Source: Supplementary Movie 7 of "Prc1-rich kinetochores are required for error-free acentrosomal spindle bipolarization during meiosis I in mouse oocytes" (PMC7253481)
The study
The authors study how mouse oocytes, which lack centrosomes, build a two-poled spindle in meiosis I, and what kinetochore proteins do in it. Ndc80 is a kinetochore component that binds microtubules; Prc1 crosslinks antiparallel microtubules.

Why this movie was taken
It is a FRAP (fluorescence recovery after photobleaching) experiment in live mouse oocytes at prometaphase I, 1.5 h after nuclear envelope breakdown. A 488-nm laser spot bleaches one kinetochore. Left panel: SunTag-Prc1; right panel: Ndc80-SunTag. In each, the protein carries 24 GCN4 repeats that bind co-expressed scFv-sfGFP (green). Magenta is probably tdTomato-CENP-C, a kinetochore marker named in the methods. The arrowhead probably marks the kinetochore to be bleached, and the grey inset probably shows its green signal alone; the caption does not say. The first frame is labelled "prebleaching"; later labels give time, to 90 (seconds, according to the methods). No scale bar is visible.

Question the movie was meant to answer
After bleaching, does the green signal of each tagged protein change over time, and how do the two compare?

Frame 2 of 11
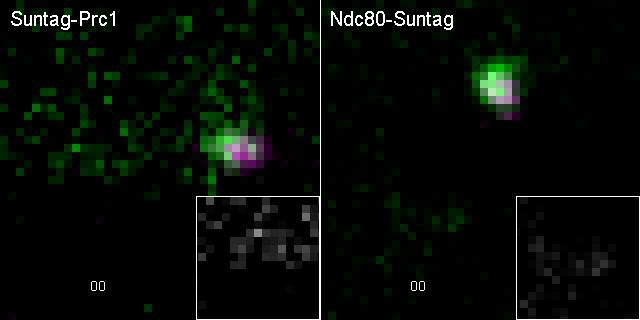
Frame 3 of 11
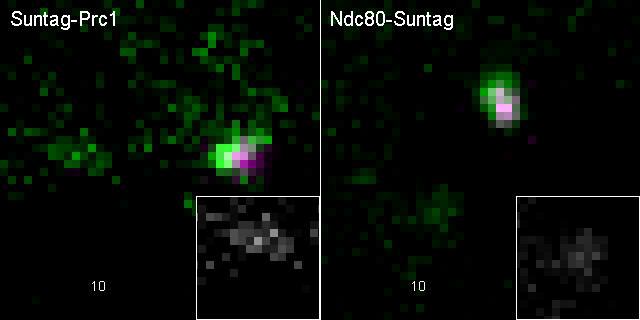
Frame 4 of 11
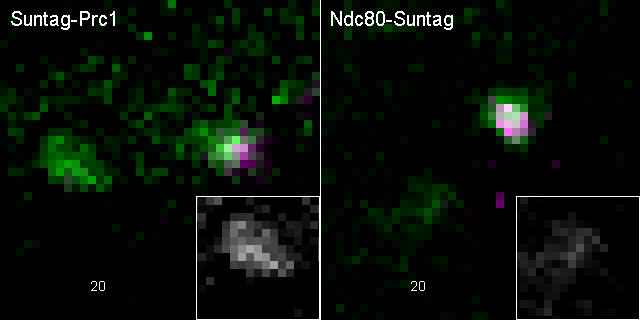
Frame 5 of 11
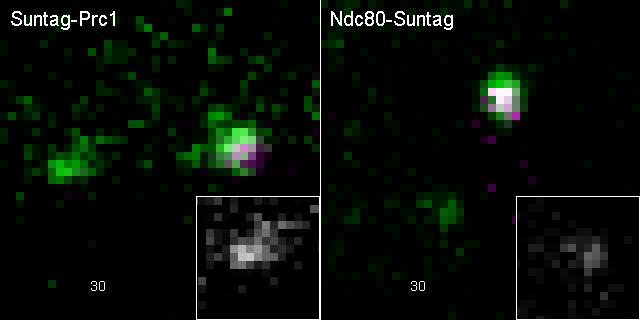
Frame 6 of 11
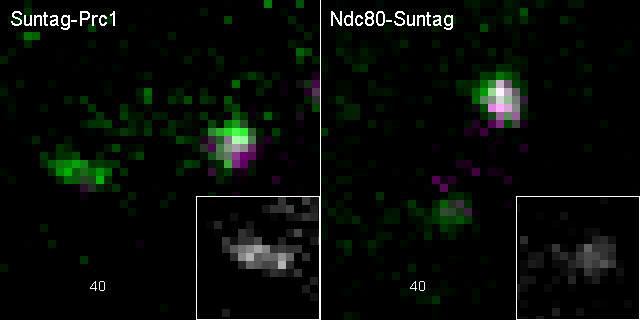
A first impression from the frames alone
Prc1 returns early without CENP-C, whereas Ndc80 returns late and together with CENP-C. Frames: Prc1 regains about half of its lost signal by 20 s while the target's CENP-C stays almost dark. Ndc80 is only a dim haze at 20 s and climbs to about half by 80-90 s, with CENP-C reappearing almost in step. Inference: a kinetochore drifting back into focus should restore both labels, so Prc1's return is better explained by replacement. Ndc80's return may be partly optical. The apparent Ndc80 recovery also differs from the stable Ndc80 binding known in mitotic cells, so either it is not real turnover or oocyte kinetochores in prometaphase are less fixed. A fast-exchanging Prc1 pool on a more stable Ndc80 platform is the simplest model.

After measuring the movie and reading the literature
Prc1 returns to a bleached kinetochore before Ndc80
In one bleached kinetochore each, tagged Prc1 regained about half its signal by 20-40 seconds while its CENP-C marker stayed nearly dark, and tagged Ndc80 regained about a fifth; the paper already plots this difference, and the CENP-C return in the Ndc80 oocyte also occurs at its unbleached neighbour.

No fixed-cell, z-stack or far-red-marker control was available, and each protein is represented by one bleached kinetochore. The causes below are therefore inferred.

The first reader said that Prc1 returns early without CENP-C, whereas Ndc80 returns late with it. The early contrast is real in this pair. Averaged over 20-40 s, Prc1 has regained about half its lost signal and Ndc80 about a fifth; the difference, 0.32, exceeds the flicker of the neighbours (95% 0.10 to 0.77). Prc1's fitted half-time is 19-22 s. At 10 s the two do not differ, and at 70-90 s the difference is not resolved: correcting for the neighbours removes it and even reverses it at 90 s. So the movie supports a faster early return, not a larger final one.

Prc1's CENP-C stays at or below 10% while green returns. A kinetochore merely moving back into focus should restore both, which favours replacement of Prc1. Two points weaken this: red is clipped to black, and the small red signal still correlates with green (r = 0.78). The stronger evidence is published: five kinetochores per construct, Prc1 half-time 17.7 s, and matching Ndc80-SunTag and Ndc80-sfGFP curves. Peer review data show no recovery of kinetochore Prc1 within 4.5 s after a shallower bleach, consistent with exchange over tens of seconds. The "dynamic Prc1" model is the paper's own.

What the paper does not discuss is CENP-C. In the Ndc80 oocyte it returns to 48% at the target, but the unbleached neighbour also goes from 66% to 99% and the haze between them from near zero to its starting level. In the Prc1 oocyte the neighbour falls and stays down. The return is therefore at least partly not specific to the bleached kinetochore. A focus shift is my leading explanation; the neighbour's nearly steady, partly saturated green argues against it, and an unbleached example that sharpens in Fig. 5a argues for it, if such drift was common. Reversible tdTomato darkening or CENP-C exchange would have to explain why the Prc1 oocyte differs. In DT40 cells mitotic CENP-C is stable.

Ndc80's green rises before red is visible, and the published means rise similarly, so a purely optical return is less likely, though not excluded. Whether oocyte Ndc80 is less fixed than mitotic Ndc80 was not tested.

Overall: early difference confirmed, late difference unresolved, main inference supported and already published, CENP-C extra probably non-specific.

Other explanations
1. Ndc80's return in the movie is mostly optical (about 20%). For: late red co-rise at target, neighbour and haze. Against: green rises before visible red, and published means of 5 rise to just under 0.5 with both tags; those means do not exclude focus effects common to all runs.
2. Reversible tdTomato darkening explains the red return (about 20%). For: red but not green changes at the neighbour; photoswitching is a known FRAP artefact (not tdTomato-specific). Against: the Prc1 oocyte's neighbour does not recover.
3. CENP-C exchange (about 15%). For: target red reaches 0.48. Against: neighbour and haze move too; 7% in the Prc1 oocyte; residence over 400 s in mitotic DT40 cells.
4. scFv exchange explains Prc1 recovery (below 5%). Against: sfGFP comparison and reported slow dissociation.
5. sfGFP dark-state reversal explains Prc1 recovery (below 10%). Against: Ndc80 carries the same reporter and regains only 0.21 at 20-40 s.
6. The difference is noise or display scaling in two single kinetochores (below 10%). Against: interval at 20-40 s excludes zero and the paper's means agree. For: late and 10-s values do not separate.

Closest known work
PMC7253481 (source, opened), nearest: same movie, same rate difference, same model. Left as new: only the behaviour of CENP-C during FRAP, in 1 oocyte per construct.
PMC8942963 (opened; DT40 cells): mitotic CENP-C residence over 400 s; Dsn1, of the Mis12 complex, recovers 20% in 300 s. Same: slow core kinetochore. Differs: mitosis; no Ndc80 FRAP in passages read.
PMC10721191 (opened; Drosophila oocytes): CENP-C exchanges in prophase I. Differs: stage, timescale, method.
PMC12214816 (opened; mouse oocytes): MPS1 promotes PRC1 recruitment to kinetochores; no FRAP passage returned.
PMC4169462 (opened): photoswitching distorts FRAP.

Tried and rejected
- Late difference in recovery (70-90 s): dropped as a movie result; the interval includes zero and neighbour correction removes it.
- Frame-wise neighbour correction as the main measure: neighbour green partly saturated and noisy.
- Ndc80 half-time: fit ran to its bound.
- Focus test by neighbour spot size and ring profile: no clear green change, limited by saturation.
- Red clipping as sole cause of the difference between oocytes: survives hypothetical offsets to 60; the true offset is unknown.
- Mitotic Ndc80 FRAP: two searches gave no title or opening reporting it, so "less fixed than in mitosis" is untested.

